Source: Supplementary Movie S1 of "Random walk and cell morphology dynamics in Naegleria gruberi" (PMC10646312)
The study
The authors film single amoebae of Naegleria gruberi (strain NEG-M, grown without bacteria) on a flat surface with a stage that automatically follows each cell, then measure centroid movement and cell outline to describe how these cells move with no directional cue.

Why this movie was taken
It gives the basic view of one untreated, unlabelled cell on uncoated glass in liquid growth medium at 30°C. It is phase contrast with a 40x objective; there is no fluorescent marker. The paper describes hyaline protrusions as dark in this contrast and calls a small bud-like bulge at the trailing end the "uroid". There is one view: the grey square is the camera field, which is repositioned on a black background according to the stage's path, so that positions are in the laboratory frame. The black area is not data. Images were taken every 1 s; the printed clock (min:s) runs from 00:00 to 01:39. Scale bar 20 µm.

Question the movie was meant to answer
How do the cell's outline, protrusions, rear and inner cytoplasm behave over time, and how does this relate to where the cell goes?

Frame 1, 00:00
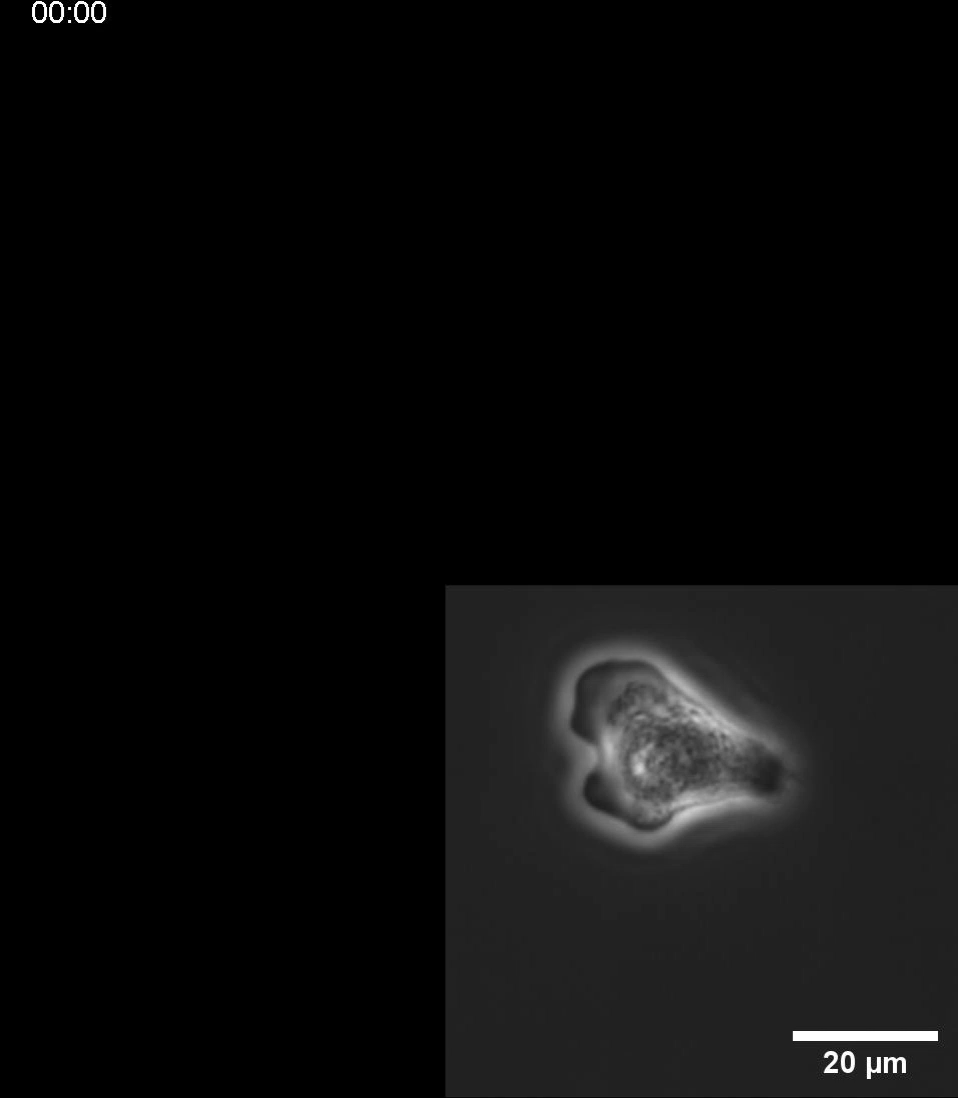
This Naegleria gruberi amoeba crawls by pushing out actin-rich protrusions and drawing its rear along behind. Other work shows that interphase Naegleria amoebae lack cytoplasmic microtubules, so actin must organise their shape and movement. Arp2/3-driven branched actin supports the broad protrusions, while myosin-based contraction probably helps retract the rear and press cytoplasm forward. Neither actin nor myosin is labelled here, so the evidence comes from the cell outline and from the boundary between clear, organelle-free hyaline cytoplasm and the granular interior. With no directional cue, the experiment asks how the cell chooses and keeps a heading from its own protrusions.

The cell is already polarised: it is about 30 µm long, broad at one end and tapered at the other. The broad end carries two smooth, dark hyaline lobes, the larger on one flank, separated by a deep cleft. They probably represent competing fronts, or one front that has split. Granular cytoplasm with organelles and vesicles fills the body behind them but has not entered most of either lobe, which suggests recent extension. The opposite end narrows to a dark, blunt knob, probably the uroid. This shape predicts travel toward the lobed end, but a single frame cannot show motion or which lobe will win.

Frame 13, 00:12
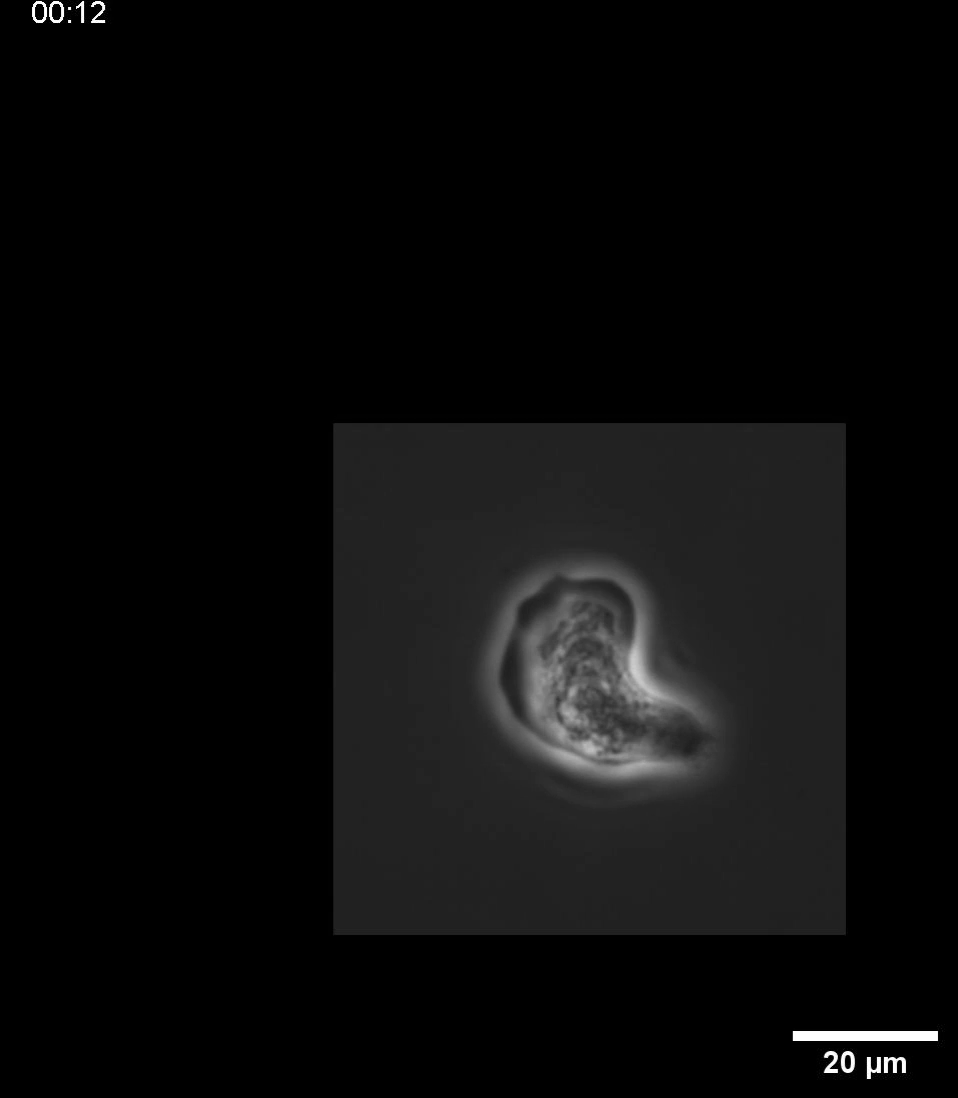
The amoeba is turning by redistributing protrusion along one continuous front rather than abandoning one lobe for another. Within about 4 s, hyaline cytoplasm fills the cleft and the two lobes merge into a crescent, so they were not simply rivals. Extension then becomes strongest on the flank that carried the larger lobe: a clear bulge forms there, and granular cytoplasm enters it from about 8 s, nearly filling it by 12 s. Small scallops along the crescent suggest that the front advances by local bursts, probably of branched-actin assembly, with pressure-driven flow a possible contributor.

The uroid stays narrow and moves forward about 12 µm, roughly 1 µm/s, so the rear detaches and retracts almost as fast as the front advances. Because the tail still trails from the old axis while the front swings to one side, the body bends into a hook with a concave inner flank. This suggests that protrusion sets the new heading and the rear follows, probably drawn in by myosin contraction, membrane tension or both.

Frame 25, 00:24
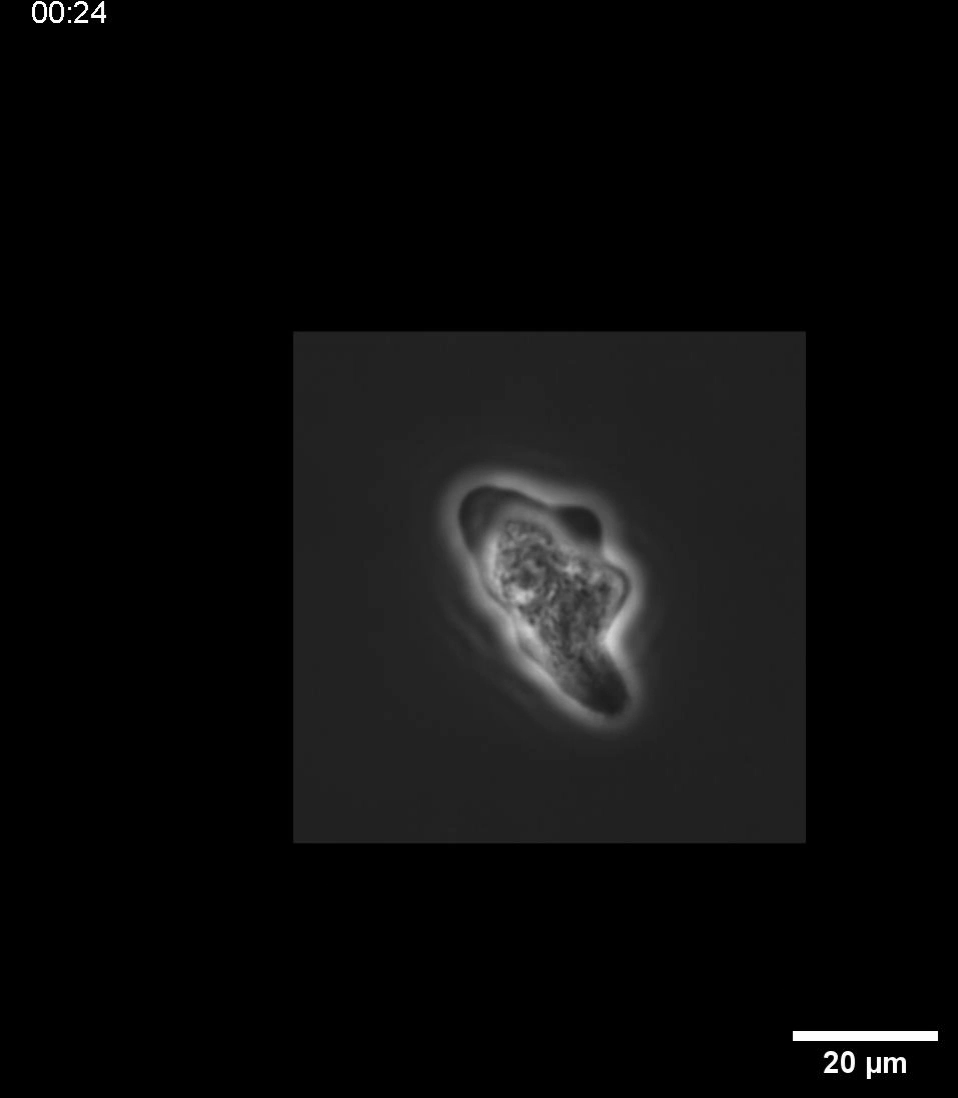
The amoeba changes heading again by replacing its front. Soon after 00:12, hyaline cytoplasm concentrates into a new lobe beside the flank bulge, while the rest of the old crescent narrows and becomes a lateral margin. The lobe is distinct by 00:16, and granules enter its base from about 00:18. They lag behind its tip, which advances about 16 µm by 00:24 and stays clear, so extension continues ahead of the flow.

The flank bulge, which I had taken as the new heading, fills with granules, stalls and shrinks to an angular knob as the body passes it. Fronts probably compete for actin assembly or cytoplasmic pressure, but outline alone cannot separate these. Between 00:20 and 00:22 a thin hyaline strip spreads sideways from the knob across the cleft, leaving a bright line inside it where the old margin lay. Membrane peeling off its cortex could do this, as could a spreading zone of actin assembly. By 00:23-00:24 a second hyaline bud swells there, between the lobe and the knob.

The uroid advances about 12 µm, again roughly 1 µm/s, swinging in behind the lobe. The hook thus straightens into an elongated body, supporting the idea that the rear follows the winning protrusion.

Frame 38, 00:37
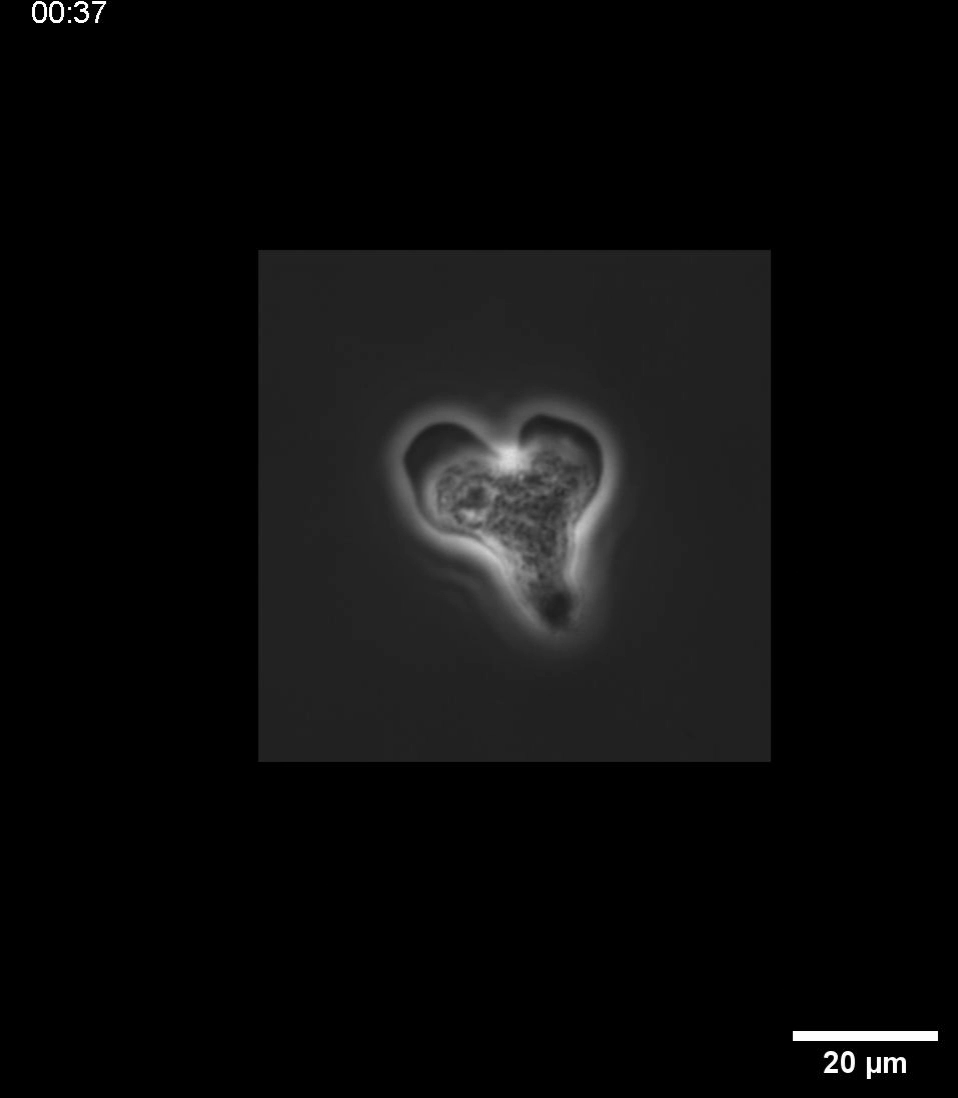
The amoeba now sustains two fronts at once, so its route is undecided. The hyaline bud that appeared by 00:24 widens mainly by spreading sideways: around 00:28-00:29 its clear layer runs along the flat margin toward the older lobe, leaving the former edge as a bright straight line inside the cell until about 00:32. Membrane lifting off the cortex would leave such a boundary, though a spreading zone of actin assembly cannot be excluded. By 00:30 the bud matches the older lobe. From then both advance roughly 5-6 µm, while the margin between them gains only about 2 µm, so the cleft deepens because that margin lags. Local loss of actin assembly, or firmer cortex or adhesion there, could explain this.

Granules cross the old boundary and fill most of the newer lobe by 00:33-00:35. A clear bump then forms on its inner side and merges into a thin rim, suggesting renewed extension. The older lobe keeps a thick clear cap. The former flank knob stays nearly fixed while the body passes, and is absorbed.

The uroid advances about 14 µm at an undiminished 1.1 µm/s, so the cell shortens and widens. Its path first points toward the older lobe, then swings between the two. The rear therefore probably follows the combined pull of active fronts, refining my "winning protrusion" idea.

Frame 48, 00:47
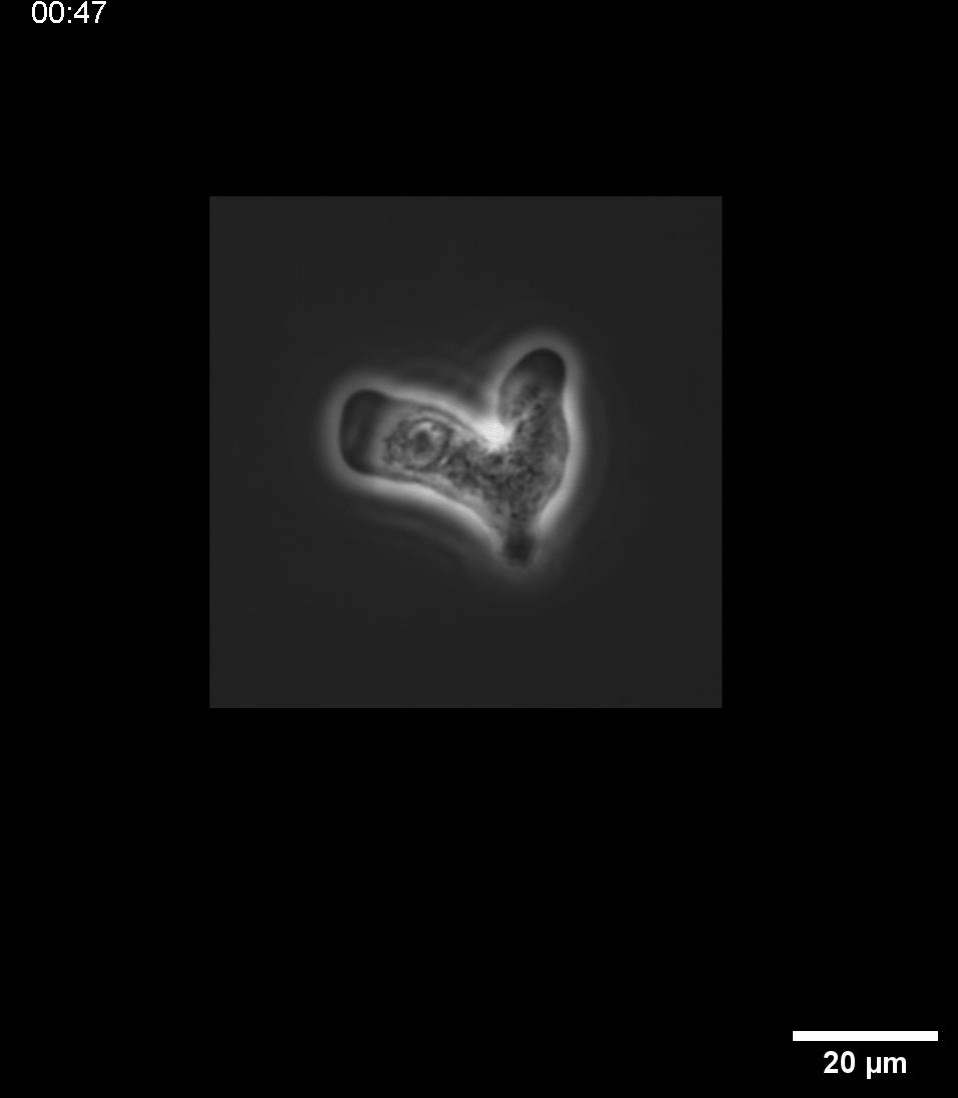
The amoeba still has not chosen a heading; instead, both fronts narrow into pseudopods that pull its body into a Y. Each tip advances about 9 µm, but in different phases: the older lobe extends at about 1 µm/s and slows slightly toward the end, whereas the newer one starts slowly, then roughly doubles its speed after 00:42 as it becomes a finger. Competition for actin assembly or cytoplasm could explain this partial trade-off, but neither lobe retracts.

A rounded body with a dark centre, probably the nucleus with its large nucleolus, though a vacuole is possible, moves about 10 µm into the older lobe. Granules also enter the newer lobe, so cytoplasm supplies both. The clear caps persist, indicating continued extension ahead of granular flow.

The cleft advances only about 3 µm. The uroid still moves at about 1 µm/s, its path bending toward the older lobe even as the newer one accelerates. Rear movement therefore does not simply track the fastest tip; cytoplasmic bulk or adhesion may also bias it.

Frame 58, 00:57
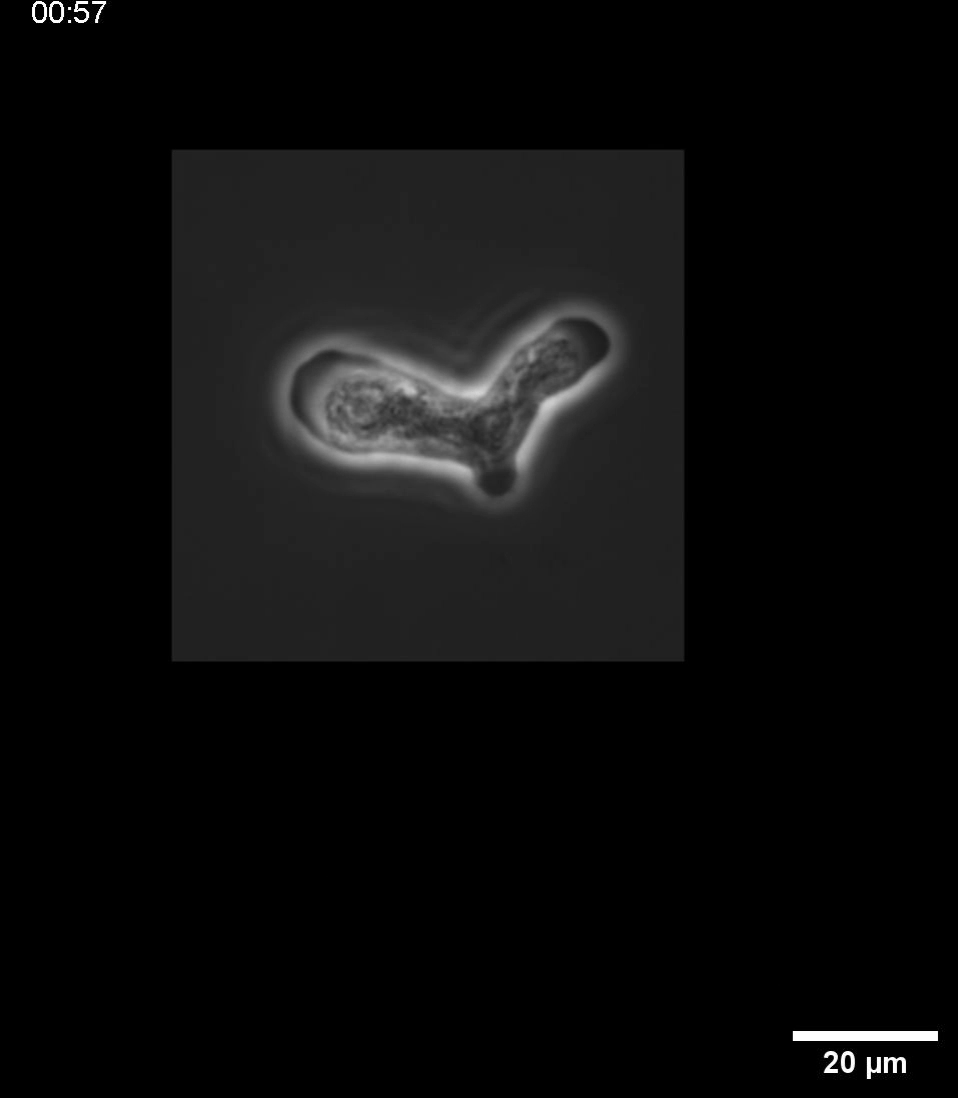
The amoeba's two fronts now pull apart, draining the shared trunk instead of resolving the choice. Each tip advances about 7-8 µm, both more slowly in the second half, and they end about 45 µm apart. The newer pseudopod swells sideways at its tip by 00:49-00:50 and bends outward, while the flank below it retracts and becomes concave. Granules then stream in until only a small clear cap remains, a pattern that preceded stalling in the earlier flank bulge. The older lobe stays about twice as wide, keeps a hyaline crescent and still carries the probable nucleus, so it looks favoured, though not yet the winner.

The cleft, nearly stalled before, advances 6-7 µm, perhaps because tension between the diverging arms straightens that margin. The uroid still covers about 10 µm, heading between the arms with a slight bias toward the older lobe. It rounds into a smooth, dark bud, probably as contraction squeezes granular cytoplasm forward. Steady rear retraction thus continues without a single dominant front.

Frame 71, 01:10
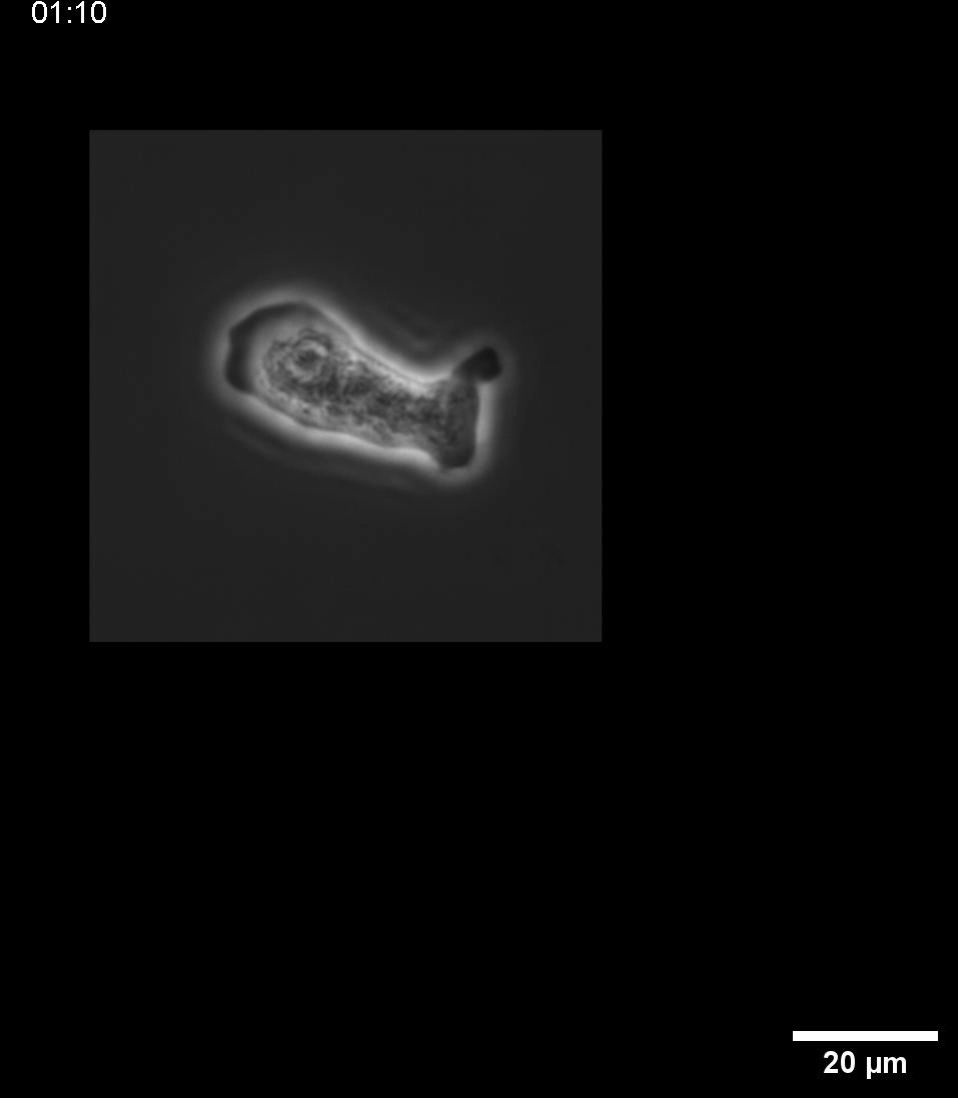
The amoeba finally chooses: it keeps the older, wider lobe and withdraws the newer pseudopod, as its smaller clear cap had hinted. The newer tip stalls until about 01:01 and blunts, then retracts, slowly at first and at more than 2 µm/s after 01:04, faster than the rear has moved so far. Granules leave the arm while its clear end persists, shrinking to a knob by 01:10. A clear cap therefore does not by itself show extension. Loss of actin assembly or adhesion, with myosin contraction or tension, could drive this collapse.

The winning lobe advances about 10 µm, and the probable nucleus travels with it. Its front had crept at about 0.5 µm/s since 00:50, then roughly doubles to 1 µm/s from about 01:00, just after the rival stops and before that arm empties. It goes no faster during the rapid collapse, easing to about 0.7 µm/s. Release from competition, for actin assembly or membrane tension, therefore fits this gain better than a push from returning cytoplasm, though timing alone cannot prove it.

The uroid slows as the rival stalls, covering only about 6 µm and turning toward the winner. The body becomes one column whose broad rear joins the old uroid and the pseudopod remnant: a failed front has become part of the rear.

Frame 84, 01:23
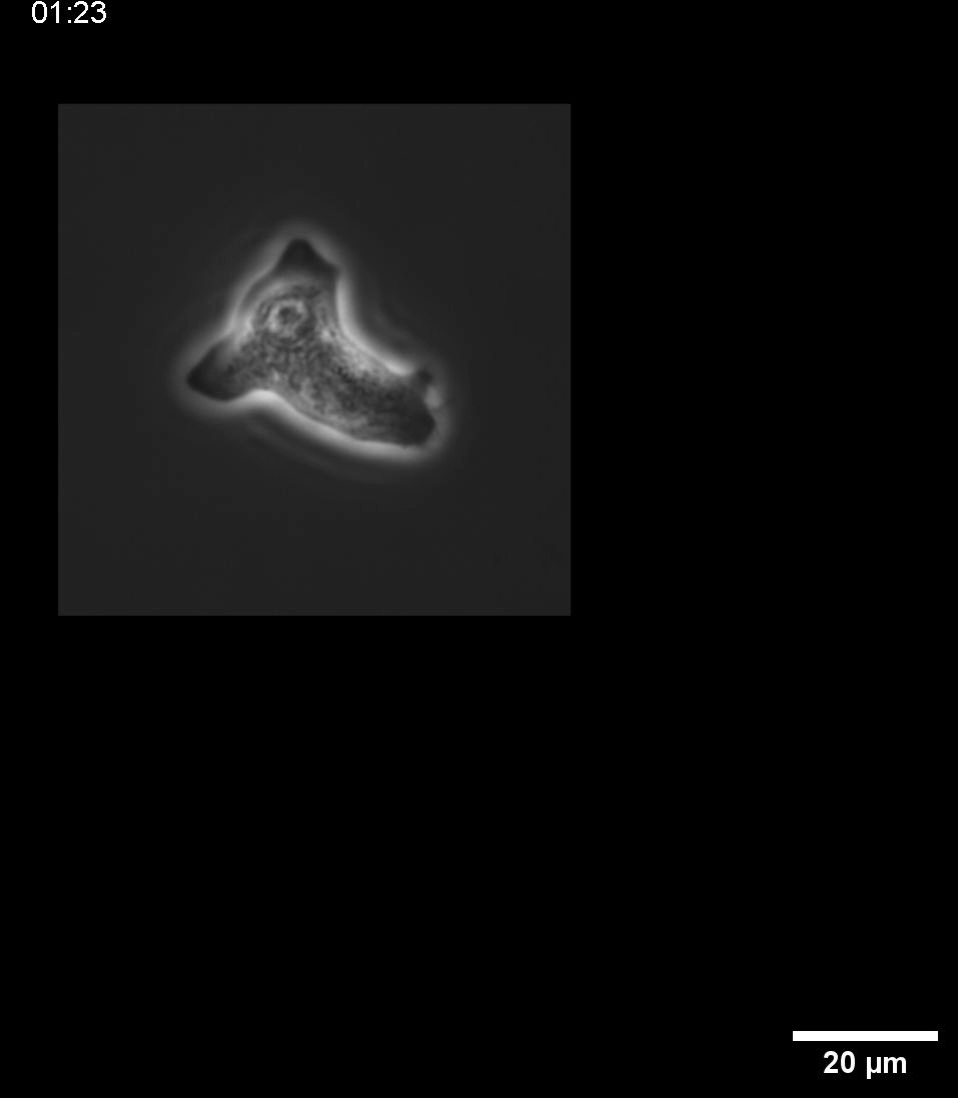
The amoeba splits its winning front in two, so its route is open again only seconds after the last choice. Until about 01:14 one thick hyaline crescent advances. By 01:16 its edge is notched and extension concentrates at its two ends, while the margin between them nearly stalls, straightens and loses much of its clear layer. This reverses the early merger of lobes: probably actin assembly persists in two patches and weakens between them, though local cortical tension or adhesion could also hold the middle back.

The ends sharpen into clear-tipped horns about 25 µm apart. One advances about 8 µm and the other about 4 µm. The probable nucleus moves about 6 µm toward the faster horn, but granules enter the bases of both, so a winner is not settled.

The failed pseudopod's remnant shrinks to a small dark knob, about 2 µm across, beside the rounding rear corner, but is not yet absorbed. The rear continues at only about 0.5 µm/s, covering about 6 µm. Divided protrusion is a poor explanation, because the rear kept about 1 µm/s while the cell carried two long arms. Lingering adhesion is more likely: a fine strand crosses the trailing edge from about 01:16, possibly a retraction fibre.

